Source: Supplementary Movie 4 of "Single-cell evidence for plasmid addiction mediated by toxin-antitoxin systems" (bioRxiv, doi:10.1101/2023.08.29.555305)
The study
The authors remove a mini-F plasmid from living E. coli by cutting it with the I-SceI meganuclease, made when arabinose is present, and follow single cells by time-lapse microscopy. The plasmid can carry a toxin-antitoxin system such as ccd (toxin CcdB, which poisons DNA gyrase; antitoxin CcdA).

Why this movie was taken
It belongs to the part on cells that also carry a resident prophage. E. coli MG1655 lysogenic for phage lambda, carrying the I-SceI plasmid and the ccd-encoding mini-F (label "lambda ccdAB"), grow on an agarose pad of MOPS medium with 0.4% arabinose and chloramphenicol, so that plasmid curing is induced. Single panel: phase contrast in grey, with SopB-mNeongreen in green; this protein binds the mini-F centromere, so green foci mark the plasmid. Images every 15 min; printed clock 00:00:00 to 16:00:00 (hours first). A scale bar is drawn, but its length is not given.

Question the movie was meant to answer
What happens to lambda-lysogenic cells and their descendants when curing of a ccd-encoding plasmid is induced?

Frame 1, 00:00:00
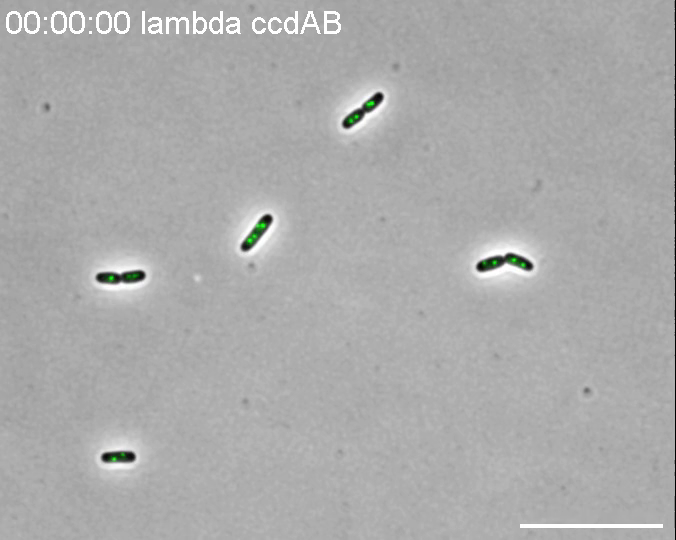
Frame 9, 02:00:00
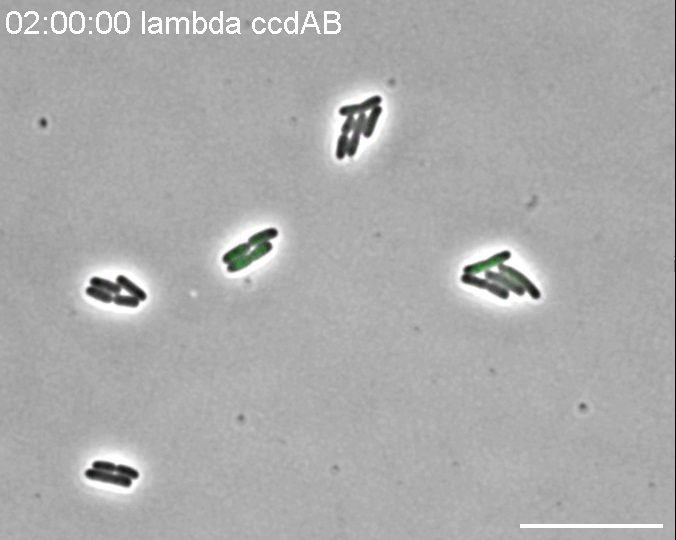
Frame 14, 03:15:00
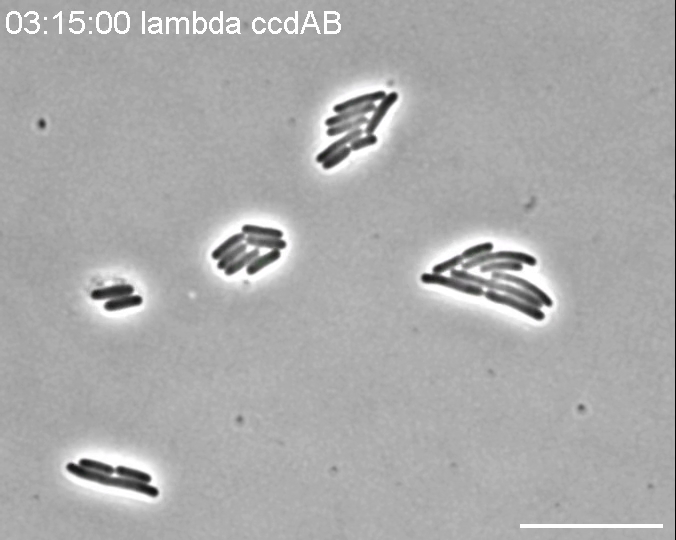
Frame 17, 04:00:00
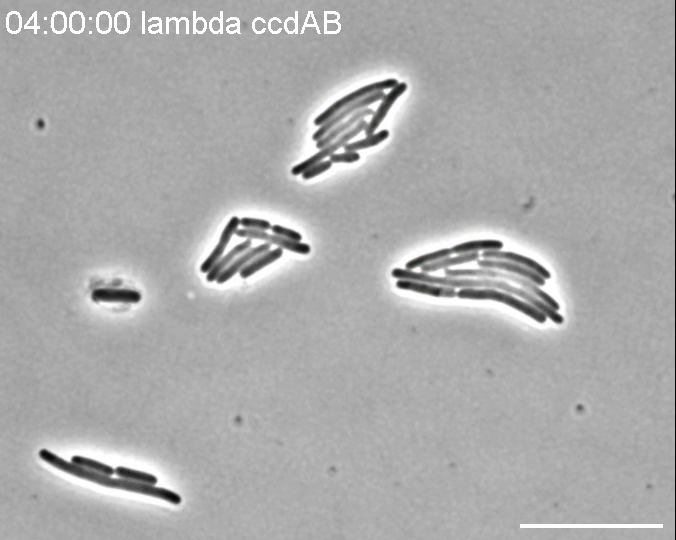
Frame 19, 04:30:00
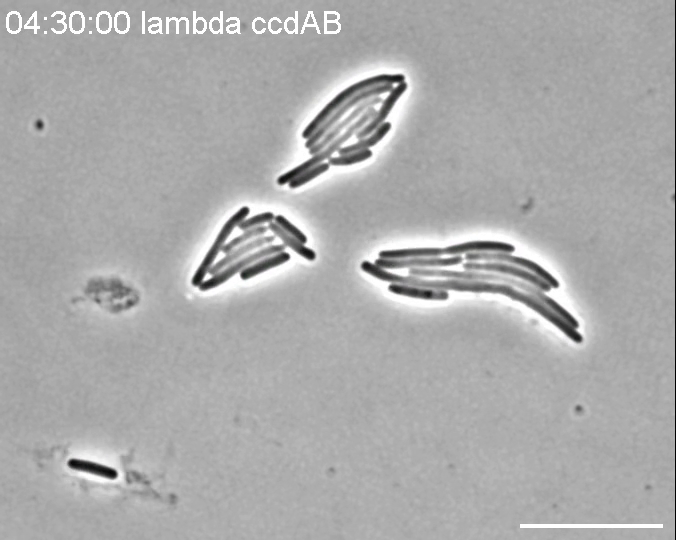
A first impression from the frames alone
Fate is shared within lineages, and lysis order and length at lysis do not follow curing order. Seen: every leftmost cell lyses between 03:00 and 04:15 as a modest rod, with little filamentation. The lowest lineage lost its foci first, yet is wiped out only at 04:15-04:45, with one short cell and one long filament lost within about 15 minutes of each other. Right-hand cells mostly lyse as long filaments, and the upper lineage largely survives. Inference: something inherited from the founder, such as CcdA/CcdB stock, CI level or plasmid damage history, sets a lineage's fate, while individual delay and length vary. The background predicts no such kin structure.

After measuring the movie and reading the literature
Lysis is only partly shared within cell families
When lambda-carrying bacteria lose a plasmid bearing a toxin-antitoxin system, two of five families burst completely, but the other three show mixed fates, including two sisters with different ends, and in the few cells that can be followed one by one the time of plasmid loss does not predict the time of bursting.

Two tests decide this claim, and neither can be done well in one movie: kin concordance over many founders, and an SOS or CI reporter in lysogens. A third, lysis time against focus-loss time cell by cell, was run and went against my first reading.

After a ccd plasmid is cut, antitoxin is no longer replenished, CcdB damages DNA, and the SOS response can wake the lambda prophage. The first reader proposed that fate belongs to the family and ignores curing order.

The description is largely right for two of five families. All four left cells burst as rods between 03:00 and 04:15. All three lowest cells burst between 04:15 and 04:45, although foci had gone by frame 3; one was a filament about three times longer than its nieces. With the empty plasmid, none of five founders lysed.

Shared fate fails in the other three families. The right family has lysing cells, a lasting ghost and a filament that founds a colony; the ghost and the first-lysing filament are sisters. The paper's Fig. 4A and 3A also show mixed families, as do five of five founders in the non-lysogen ccd movie, by eye.

On curing order the reader does better than I first judged. In eight individually followed cells, last focus does not predict lysis (rho -0.08, p=0.58). In the left family the daughter that kept its foci longer had the progeny that burst first. Across five families there is a weak positive trend (rho 0.50-0.78, p 0.23 and 0.10). One parDE founder shows SOS onset following focus loss, but that is another toxin and no prophage.

One kin signal remains. The delay from last focus to lysis was 4.0-4.5, 3.75-4.25 and 2.5-2.75 h in the three curing units that can be followed, tighter than shuffling gives (p=0.048; clock time p=0.029). It is post hoc, with seven cells. Both small families lysing entirely has probability 0.022 at the paper's 58% rate, before allowing for choosing them afterwards.

So final fate is not reliably shared; lysis delay might be, among descendants of one cured cell. No cause was measured. The paper pools fates and does not plot lysis time or kinship in what I read. Lambda lysis time is known to vary between identical lysogens (PMC3166277), by minutes rather than the hours seen here, so most of the spread probably arises upstream; that is inference. The finding is a modest lead that needs many founders aligned to focus loss.

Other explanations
(1) Founder- or mother-inherited state (toxin/antitoxin stock, CI level, damage) sets fate or delay, about 25%. For: 7 of 7 lysed in two families; lag clustering in 3 units (p=0.048); daughters of the left founder differ by over 1 h in lag. Against: 3 of 5 families mixed; one sister pair split; the cause is unmeasured.
(2) Curing time sets lysis time, about 10%. For: weak between-family trend (rho 0.50-0.78, not significant); 1 parDE founder in which SOS followed focus loss. Against: cell-level rho -0.08; reversal within the left family; left before lowest.
(3) Pure chance with no kin effect, about 8%. For: small n, post hoc tests. Against: lag clustering.
(4) Local effects (crowding, released contents), about 2%. For: lysis is clustered in space. Against: 1 long filament survives beside lysed neighbours in the right family. Not tested directly.
Imaging artefact is unlikely: debris persists and the EV control shows no lysis.

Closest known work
Nearest: PMC10899753 (opened in passages), the published version of this study. Same: same system, lysed/dead/live fates. Differs: fates pooled over curing events; no kin or lysis-time analysis in the passages read. Left as new: only the hint that lysis delay clusters within a cured cell's descendants. PMC3166277 (opened in passages): lysis time varies among genetically identical heat-induced lambda lysogens (wild type mean 65.1 min, SD 3.24 min; SD about 9 min in slower growth). Same: variable lysis timing. Differs: synchronous induction, no toxin; spread there is minutes, here hours. PMC11324026 (opened in passages): loss of restriction-modification plasmids gives filaments and SOS; no prophage. PMC2994835 (abstract only): heterogeneous LexA-regulated expression. Searches for sister or lineage concordance of prophage lysis gave no direct match.

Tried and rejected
My first reading, that curing time explains lysis order: rejected at cell level (rho -0.08, p=0.58, n=8) and reversed within the left family. Between-family rank test: positive, not significant. Left versus lowest permutation: p=0.086. Colour-threshold SOS fractions in the non-lysogen ccd movie: most pixels intermediate, so unused; mixed fate there is by eye. Dark-area drops gave no clean per-cell times in packed families. A misplaced left-family crop was redone. A full tree of upper and middle families was not made. Needed but not possible here: sister/cousin comparison over many founders, and an SOS or CI reporter in lysogens.

